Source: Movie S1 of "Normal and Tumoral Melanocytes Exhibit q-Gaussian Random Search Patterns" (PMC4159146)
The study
The authors film normal (Melan A) and tumoral (B16F10) mouse melanocytes, and B16F10 cells contaminated with mycoplasma, on flat plastic. Cells are plated very sparsely with no externally applied chemical gradient. The authors track the centroid of each cell outline and analyse the statistics of its movement.

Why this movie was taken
It is a close view of a B16F10 cell, a line derived from a mouse melanoma, to accompany the tracking data. The caption does not mention contamination, so the cell is presumably from the uncontaminated line. It is a single panel of phase-contrast time-lapse, with no fluorescent marker; grey levels and bright halos are optical contrast. Labels in the frames read phase, objective 80x, exposure 75 ms, 640 x 480 binning; scale bar 10 µm. No clock is printed. Tracks in the paper were sampled every 1 min, but the interval and duration of this movie are not stated. Many frames are repeats (about 430 distinct of 3004).

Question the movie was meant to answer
How do the shape, edge and position of a single cell behave over time when no external cue is supplied?

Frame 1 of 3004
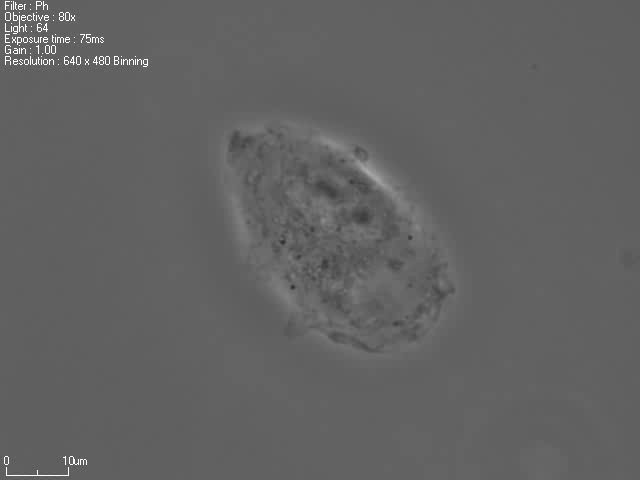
A single B16F10 melanoma cell is spread on plastic with no neighbour in view and no supplied gradient, so any direction it takes must come largely from its own machinery. In crawling cells generally, Rac- and Arp2/3-driven actin assembly pushes out a thin lamellipodium, integrin adhesions grip the substrate, and Rho-driven myosin II contraction pulls in the sides and rear. The experiment asks whether those activities settle into one stable front or keep shifting around the edge, and how that moves the cell body.

At this moment the cell is an elongated oval, roughly 45 by 25 µm, already attached and flattened. Dark, folded ridges line its broad lower end, probably membrane ruffles where protruding edge has lifted or folded back, while the narrower opposite pole carries a small dense tuft that could be another ruffle or a retracting tip. The smooth, bright-haloed flank between them suggests a steeper, thicker margin, perhaps held under tension. Dense bodies in the upper half are probably nucleoli, which would place the nucleus there; beside it lies granular cytoplasm packed with vesicles and organelles, perhaps including melanosomes. The broad end is the likelier front, but a single frame cannot show whether it is advancing.

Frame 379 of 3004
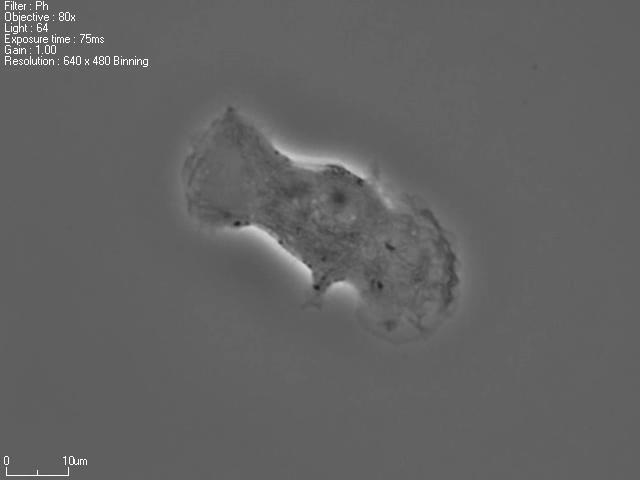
The cell has broken its oval symmetry into two competing fronts. It first became broader and more angular, then the formerly narrow pole spread into a wide, ruffled lamella while both flanks drew inward, their bright halos marking steeper, thicker margins. The opposite end, which I had called the likelier front, shrank to a narrow, spiked tail as if being retracted, then reversed and fanned out again into a thin lamella with a ruffled rim.

Probably Rac–Arp2/3 actin assembly restarted at that tail before its adhesions let go, while myosin II tension pulled the sides into arcs between anchored points. The pointed spur left on one flank looks like such an anchor. Regrowth of a collapsing rear suggests that polarity is not yet locked in.

The nucleus, now supported by a rounded outline around the dark nucleoli, follows this contest. It travelled about 11 µm toward the first lamella while the other end was narrowing, then turned back by about 4 µm once that end had fanned out, leaving a net shift of only about 4 µm. Renewed grip at the regrown end probably pulls against the first front.

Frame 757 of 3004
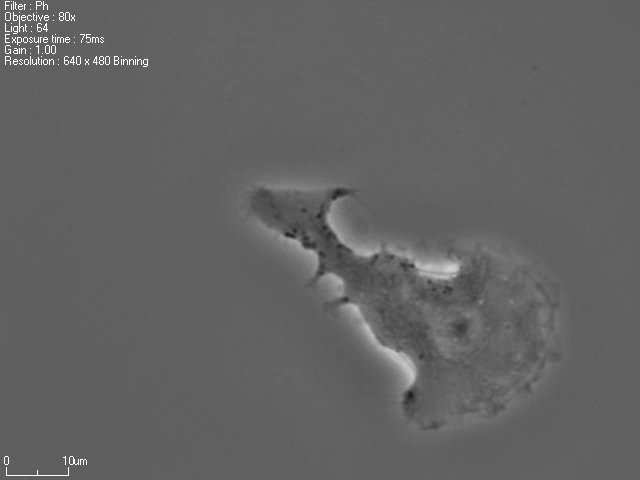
The cell has begun to travel: one of the two fronts now dominates, while the opposite end has become a tail that keeps trying to protrude. The winning front stayed spread throughout and widened into a crescent-shaped lamella with a ruffled rim. The nucleus followed it stepwise by about 28 µm, far more than before, while the tail tip gained only about half that.

The tail did not simply retract. It shrank to a thin stalk, fanned out, narrowed to a dense paddle as a neighbouring protrusion opened, fanned out again, and is now narrowing once more to a paddle on a tapering neck. Each collapse probably reflects myosin II contraction outpacing adhesion; each regrowth suggests renewed Rac–Arp2/3 activity, perhaps permitted as tension falls. The scalloped flanks and spurs fit contractile margins suspended between lingering adhesions. Dark granules, possibly melanosomes, crowd into the tail and concave edges. So the cell can sustain one direction without silencing its rear.

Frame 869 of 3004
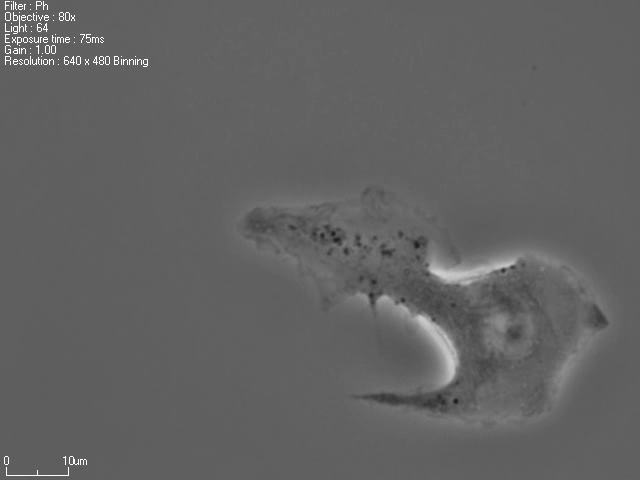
The cell is losing its single dominant front: its rear has become an active lamella again while the former leading edge loses its ruffles. The tail first thinned to a taut stalk. A small ruffled bud then opened on the adjacent flank, and membrane spread from the stalk's base along both sides, absorbing the bud into a broad, ruffled sheet. Granules packed in the stalk scattered through it as cytoplasm flattened.

The tail tip drew in by only about 4 µm before pushing out again, so its adhesions probably held while Rac–Arp2/3 activity restarted along the shaft. The old front advanced early, then lost most of its ruffles and became angular, suggesting weakened protrusion between anchors, although late on a dense corner jutted out by about 4 µm. The nucleus still moved about 9 µm toward it.

A slender process also grew from the rear corner, reaching roughly 9 µm beyond that corner's earlier position, so it is not merely a retraction fibre. Protrusive activity thus appears to be redistributing without an external cue.

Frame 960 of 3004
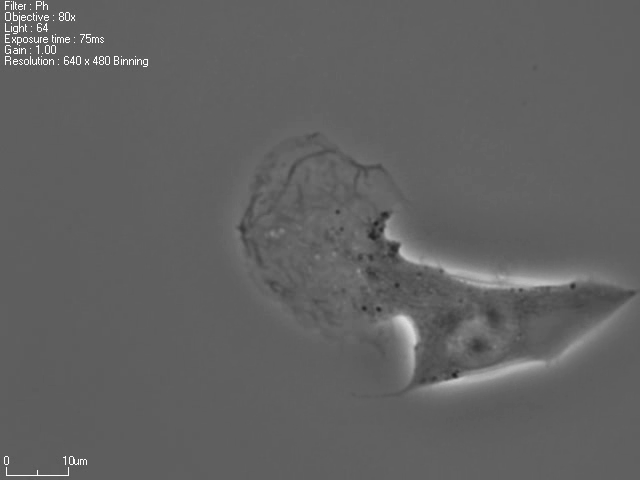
The cell has reversed its polarity: the former rear is now the dominant front and the former front a pointed tail. The old front first recovered: it ruffled again and gained at least 5 µm, its tip reaching the edge of the field, before narrowing, its margins becoming taut, bright-haloed arcs converging on one tip. Meanwhile the opposite lamella spread sideways from a tapered shape into a ruffled fan roughly 35 µm across, though its outermost point barely advanced.

The nucleus hardly moved until late, then shifted about 6 µm toward the fan. That order suggests Rac–Arp2/3 protrusion prevailed there first, and myosin II contraction then drew the cell body over, with the tip still adherent. Competition for actin or membrane, or rising tension, could explain the old front's collapse. Granules cleared from much of the fan and gathered near its neck, perhaps through retrograde flow or exclusion from thin lamella. The slender process thinned to a fine fibre, so its outgrowth was not sustained.

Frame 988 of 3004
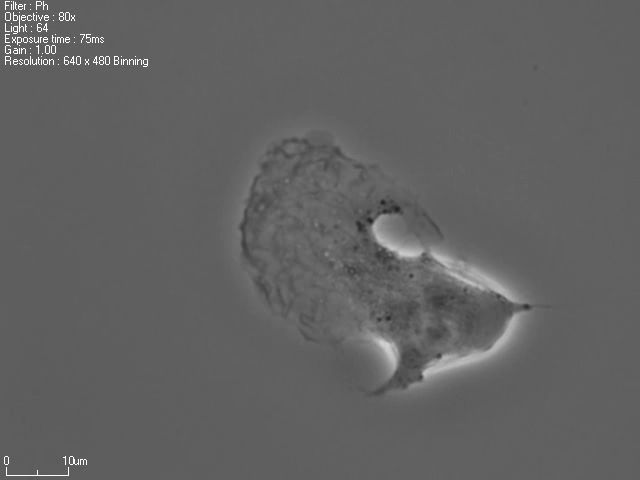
The cell is completing its reversal by pulling in its rear. The tail tip, anchored until now, has given way and drawn in by about 17 µm. It went in steps: a quick early loss of 7–8 µm that left a blunt, rounded end, slower narrowing, then another abrupt shortening to a dense nub trailing a fine fibre. That rhythm fits myosin II tension breaking adhesions in batches, with the fibre probably a retraction fibre still stuck to the plastic.

The nucleus followed more smoothly, moving 6–7 µm toward the fan, while the cell body shortened and darkened, presumably thickening as the tail's contents were drawn in. The fan's outermost rim barely advanced, so this displacement comes mainly from rear retraction, with the fan serving as the holdfast.

Protrusion continues sideways: a thin flap from the fan has grown along the concave flank, almost enclosing the notch, and the opposite spur has thickened into a small ragged lobe, so activity is not confined to the fan's rim.

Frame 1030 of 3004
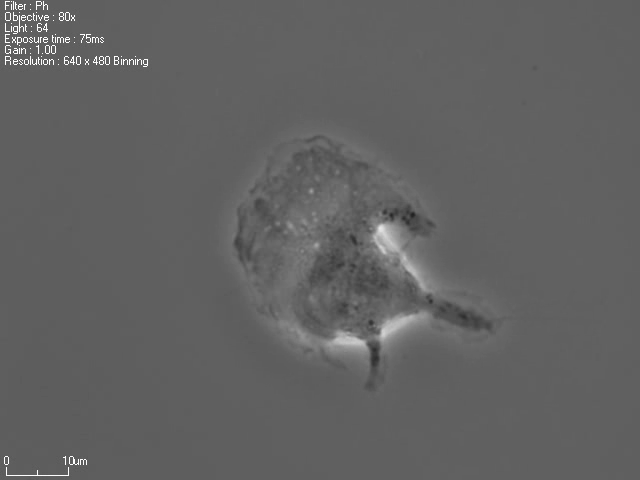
The cell is hauling its nucleus and thick body into the stationary fan, now leaving the tail behind. The tail tip first recoiled about 6 µm to a blunt end, then stayed nearly fixed while the body withdrew from it, drawing the wedge-shaped rear out into a narrow process. Reattachment, or adhesions that never released, probably anchors it against myosin II tension. The nucleus advanced roughly 10–15 µm, but the fan's outer rim less than 1 µm, supporting its role as holdfast.

The ragged flank lobe collapsed quickly into a stalk with its tip in place, so its growth was not sustained. The flap bordering the notch instead thickened and filled with dark granules, becoming a hook as the body moved away from it. Phase-bright vesicles became prominent in the fan, possibly macropinosomes formed by its ruffles. A faint thin fringe now borders the tail process, hinting that rear protrusion may be restarting.

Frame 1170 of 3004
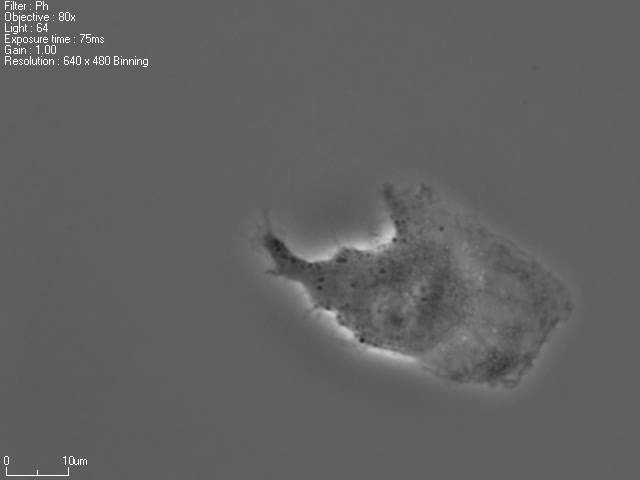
The cell has reversed polarity again: the tail I described as being left behind became the new front, and the former fan is now a narrow tail. So my "completing its reversal" was premature. The tail first shot out about 11 µm as a thin-edged process, then spread sideways into a ruffled lamella about 25 µm wide while its outermost rim nearly stopped.

The old fan stayed broad during this early outgrowth, and the nucleus was still carried about 6 µm further into it. The fan then lost its ruffles, and its margin became smooth and bright-haloed. It collapsed into a blunt block, then a dense, fibre-tipped tail. Only during this late collapse did the nucleus turn and move about 12 µm toward the new front. This order fits Rac–Arp2/3 protrusion re-establishing grip before myosin II contraction hauls the body over. Regrowth before collapse suggests competition for actin, membrane or signalling, though none is visible.

The hook and flank stalk were absorbed as the body narrowed. Phase-bright vesicles faded from the old fan and appeared in the new lamella, supporting an origin in active ruffles.

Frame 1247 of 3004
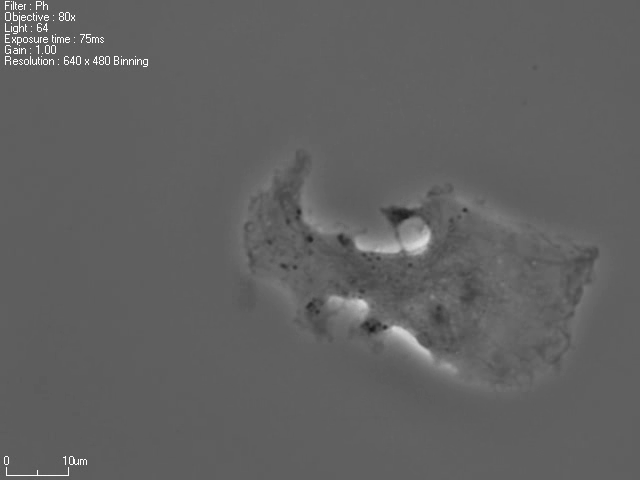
The cell is again splitting its protrusive activity between two ends: the tail has reopened into a second lamella without the front collapsing. A thin veil appeared at the tail tip, shot out along the concave flank as a curved process about 11 µm long, then filled backward into a ruffled sheet about 20 µm across. Granules dispersed into it from the dense tail, as cytoplasm probably flowed into flattening membrane.

The nucleus moved steadily 6–7 µm toward the established front, then stopped once the rear lamella had spread, suggesting that a newly gripping rear balances the pull. The front spread little except at one corner, which jumped out about 4 µm, then stiffened into a dense tip.

Between the two ends, the flanks drew into deeper arcs between granule-packed anchors, fitting myosin II tension. The notch's lip curled inward, and a thin strand now seems to bridge it, probably enclosing a bright-haloed gap, although a bleb is possible. A small flap also opened from the opposite flank.

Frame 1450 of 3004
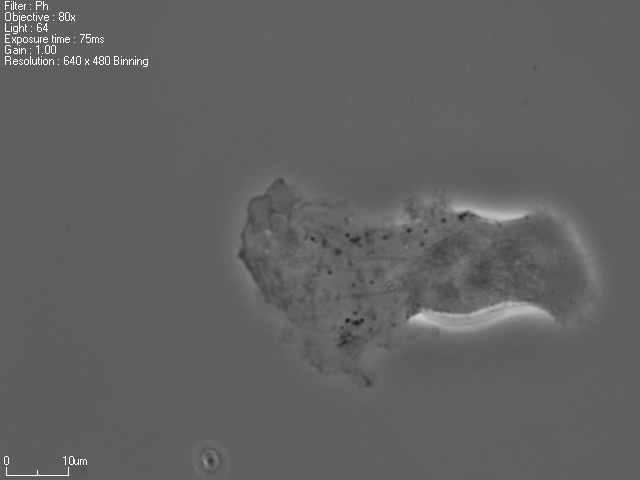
The cell is shifting protrusive dominance back to its rear, though its body has not yet followed. The rear lamella first collapsed into a thin, granule-packed hook, its process tip drawing in about 9 µm, while the front advanced 2–3 µm at most, and rounded up. Myosin II contraction probably outpaced rear adhesion here. A small fringe then appeared at the hook, and two lobes spread from the hook and its base and merged into a ruffled sheet about 33 µm across. Its outer rim merely regained its former reach, so old adhesions may have served as footholds.

The sheet filled the concave flanks between anchors, and granules dispersed through it; faint straight lines across it could be actin bundles or folds. The bridged notch opened and its lip was absorbed, favouring a gap over a bleb.

The front still ruffled while the rear regrew, then narrowed and became smooth and bright-haloed, as the old fan did before collapsing. The nucleus has barely moved overall, consistent with protrusion switching before body transport.

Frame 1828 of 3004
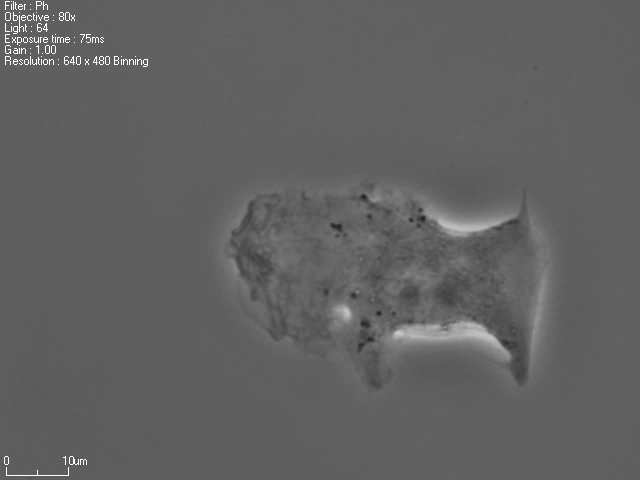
The cell is oscillating between two opposed fronts. After my last note the smooth front collapsed to a dense tail and the nucleus moved about 18 µm into the opposite fan. The tail then regrew roughly 10 µm into a ruffled lamella, the fan shrank to a forked tail, and the nucleus went back about 17 µm. Now that forked tail has spread again, while the other end has become a smooth, concave edge strung between two spikes, drawn in by about 10 µm, with the nucleus again shifting away from it.

Each time, the new lamella appears before the old one collapses, strengthening the view that regained grip precedes myosin II hauling. The two ends return to nearly the same limits, so the nucleus ends only about 6 µm from its start; persistent adhesions or deposited matrix might guide this reuse.

Granules pack into flank anchors, then scatter as membrane spreads. A flank gap was bridged, widened and reopened; the bright spot now in the lamella is probably another gap being sealed, though a vesicle is possible.

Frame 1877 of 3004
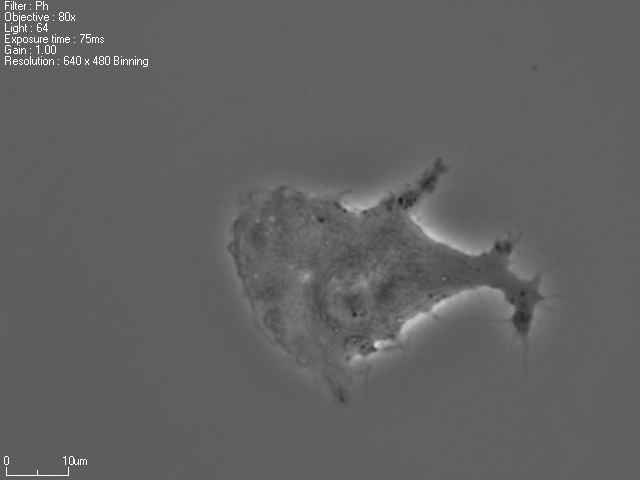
The cell is hauling its body into the spread fan while its rear grip gives way sideways. The nucleus moved about 8 µm toward the fan, fastest early, while the rear was still broad, so body transport does not have to wait for tail collapse. The fan's outermost rim stayed put; membrane spread obliquely beside the flank spur instead, so the fan again acts mainly as holdfast.

The rear's two corners crept together, then late on its concave edge caved in abruptly, leaving a neck about 5 µm wide and a spiky tip trailing fine fibres. The tip barely retracted, fitting myosin II tension breaking corner adhesions first.

A flank anchor also sprouted a process about 7 µm long, which stopped and then packed with granules: probably a local burst of actin assembly at an old adhesion.

New phase-bright spots appeared within the lamella, away from any edge, and shrank, favouring macropinosomes. The earlier spot shrank away near the spur, so its identity remains open.

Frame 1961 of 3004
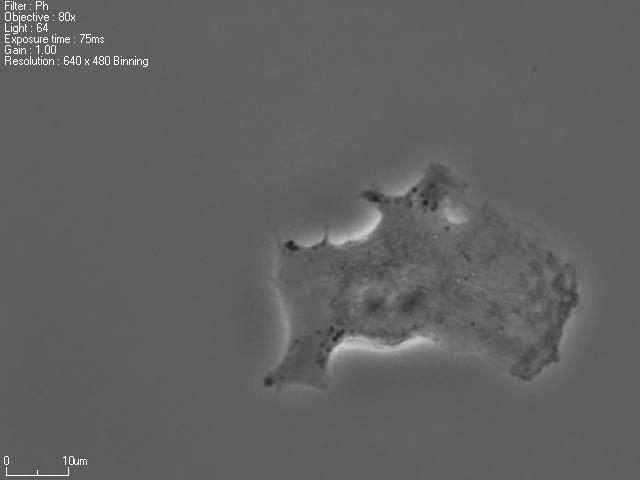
The cell is reversing again: the tail whose grip seemed to be failing has become the front. Its body's drift into the old fan continued for only another 3 µm or so.

Two prongs first grew about 4–5 µm from the tail tip, along the lines where retraction fibres had been. Thin membrane then opened along the neck and filled the space between them into a ruffled sheet nearly 30 µm across. Its outer rim then barely moved, suggesting that fibres still stuck to the plastic guided renewed actin assembly and set its limit.

The old fan lost its ruffles as the sheet opened, then became a concave, bright-haloed edge drawn in by about 9 µm between persistent anchors, consistent with myosin II tension. The nucleus paused, then moved about 6 µm toward the new lamella late, again after new grip was available.

The flank process held its tip in place, then broadened and met the new sheet, apparently enclosing a gap between them.

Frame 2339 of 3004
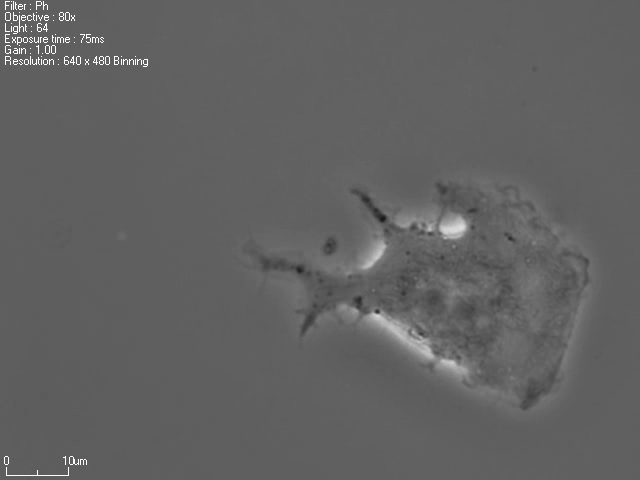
The cell has run a full cycle of its oscillation: it moved toward the ruffled front, back toward the collapsed end, and out again. The opposite end first shrank to a forked, granule-packed tail, then pushed a thin veil from one prong and spread into a lamella. Its rim passed the concave edge and corners left at my last note by 5–7 µm, but only returned to the limit of the previous fan there. The nucleus had hardly turned back when that lamella opened, but then travelled about 13 µm toward it while the other end became a concave edge and then a narrow neck. Next the neck's tip fanned out into a ruffled sheet; the nucleus shifted only about 3 µm as this grew, then about 11 µm as the opposite end collapsed again into two prongs.

Both half-cycles support grip before myosin II hauling. Similar forked tails and nearly repeated limits fit reused adhesions, although the net result is about 9 µm of nuclear displacement. The current front's rim is now straight and smooth between dense corners, a state that preceded earlier collapses, so its protrusive activity is probably weakening. A thin strand again bridges a bright flank gap.

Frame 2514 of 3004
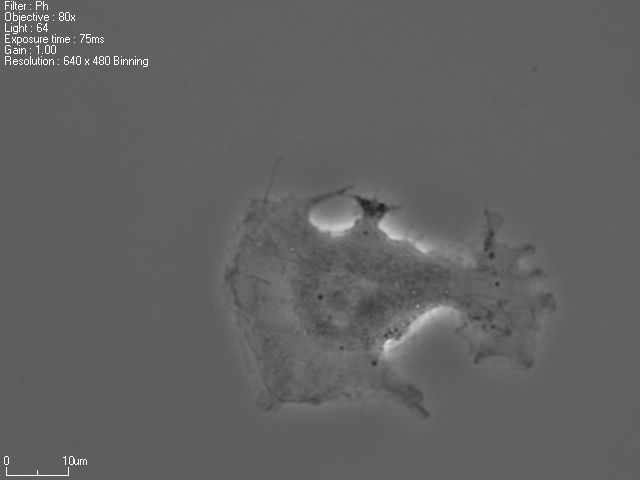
The cell has swapped fronts once more and is already reopening the end it abandoned. The forked tail first extended a paddle-ended prong, then membrane spread sideways into a ruffled sheet about 33 µm wide, while its outermost limit gained only 2–3 µm. The nucleus stayed put during this spreading, then moved about 15 µm, fastest as the opposite edge drew in roughly 8 µm and turned smooth and bright-haloed. This again fits Rac–Arp2/3-driven grip before myosin II hauling. The old front ruffled briefly before collapsing, so its weakening was not immediate.

That collapsed end narrowed to a neck with spiky corners and fine fibres, then membrane filled between the spikes into a scalloped lamella. Still-attached fibres probably served as footholds.

The flank process joined the growing sheet and the gap between them closed, while the bridged gap beside the nucleus opened. Granules later repacked at the process's former site, where a new gap is widening, supporting anchor reuse. A blunt lateral arm has also emerged from the front.

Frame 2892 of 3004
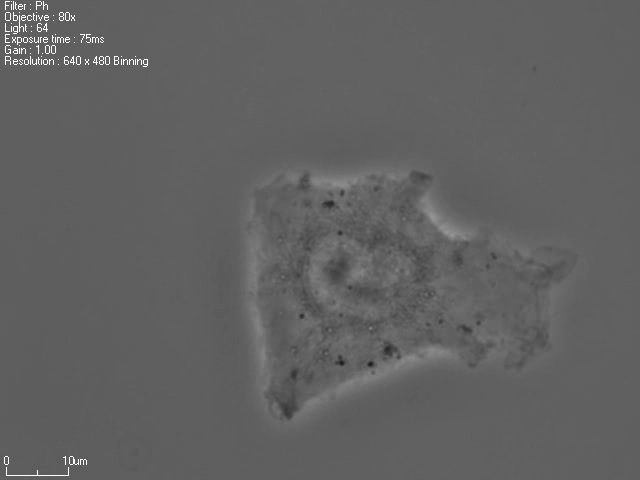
The cell has run another full cycle, and its fronts now seem to be exchanging roles again. The reopening end spread into a ruffled fan that advanced about 6–7 µm, while the opposite front became a smooth edge strung between dense corners. The nucleus stayed put until that fan was open, then moved about 14 µm toward it. The collapsed end regrew from its spikes into a broad lamella, and the nucleus returned by about 14 µm, most of this before the opposing end had narrowed to a tail. That supports grip before myosin II hauling, with tail collapse not required first.

That tail has now fanned out, while the opposite margin has lost its ruffles; the nucleus has barely responded. Its net shift is about 5 µm, mostly sideways.

The flank gaps shrank and sealed as membrane spread, although one first widened beside a retracting corner, and the lateral arm thinned to a spike, then vanished. The nuclear outline is clearer, perhaps because the cell is flatter: it now covers roughly half as much area again as at the start.

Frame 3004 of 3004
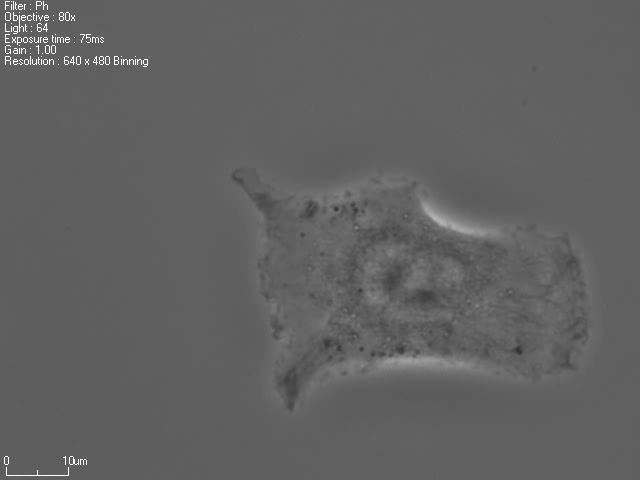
The cell ends the movie committing its body to the reopened fan while its old front already restarts protrusion. Membrane filled the fan's ragged edge into a continuous ruffled crescent about 25 µm wide, whose rim then nearly stopped. The nucleus barely moved during the early filling, then travelled steadily about 9 µm toward it, again fitting Rac–Arp2/3-driven grip before myosin II hauling. The opposite end stayed broad between its corner anchors, so its collapse was not needed for transport.

As the body left, that end's taut, bright-haloed edge lost its halo and became thin and ruffled, with few granules, and late on one corner quickly shot out a narrow process, about 7 µm long. Relaxed tension or freed actin might permit this, but neither is visible. Faint lines along the fan could be actin bundles or folds.

Without a supplied cue, this cell is motile but never locks its polarity: competing ends alternate between shared anchors, converting much of its activity into back-and-forth movement.

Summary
A lone B16F10 cell lets two opposed ends compete for its front. An end spreads a thin ruffled lamella, probably by Rac–Arp2/3 actin assembly. It grips, and contraction, probably by myosin II, draws the nucleus and thick cytoplasm over. No molecule was labelled. Times are frame numbers because the real interval is unknown.

The cell began as an attached oval (frame 1), formed two fronts (379), and carried its nucleus about 28 µm toward one (757). The tail then became a fan, reversing the cell (960), which dragged in its rear (988–1030). The tail regrew and reversed it again (1170). From about 1247 the ends alternated, one a ruffled lamella while the other became a concave edge or tail, and the nucleus shuttled roughly 14–21 µm per swing. The body changed direction about a dozen times, while the area it covered grew by roughly half. By 3004 the nucleus lay only about 15 µm from its starting position, and the old front was already protruding again.

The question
The movie answers clearly for this cell, but only partly in general. Shape alternates between a broad body and an elongated one with a fan and tail (960, 1877). The edge stays active at competing sites, with protrusion, stalling and collapse recurring at similar places (1247, 1961, 3004). Position follows late and in steps, mostly back and forth along one axis from about 1247 onward, after an early excursion (757–960). No front keeps dominance, so polarity arises without a supplied cue but does not persist. One cell, with no known interval, cannot establish speeds, a period, population statistics, or differences from Melan A or contaminated cells. An unseen substrate feature could also fix the axis.

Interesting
1. The cell regrows lamellae from spikes, retained tips and fibre tracks, to nearly the same limits (1828–2514). Surviving adhesions or deposited matrix could act as a spatial memory; isolated MDCK cells on printed lines oscillate over footprints containing their own fibronectin and laminin [PMC8257581]. The reuse is fairly certain, its cause is not. Test: image paxillin by TIRF, stain fibronectin, and film cells on fresh versus previously occupied matrix.

2. New lamellae usually open before the nucleus moves, and the body can move before the old front collapses (1877, 2892, 3004). Grip at the new end, rather than rear release, may set reversal timing. In other melanoma lines opposed lamellipodia can oscillate out of phase, modelled as competition for Rac and Rho with matrix feedback [PMC5436877]. I am moderately confident. Test: combine traction-force microscopy with Rac and myosin reporters, photoactivate Rac at the tail, and inhibit myosin II with para-aminoblebbistatin, because blue light degrades blebbistatin itself [PMC4886532].

3. Phase-bright vesicles appear within active lamellae and fade from the collapsing fan (1030–1170, 1877). They could be macropinosomes that recycle membrane or integrins between ends; integrins are a known macropinosome cargo [PMC8236918]. Confidence is low to moderate. Test: follow fluorescent dextran uptake and labelled integrin, then ask whether the macropinocytosis inhibitor EIPA changes reversals. EIPA also blocks Na+/H+ exchange [PMC1968161], and the exchanger NHE1 itself affects melanoma migration [PMC6842528], so a change would need a second, independent block.

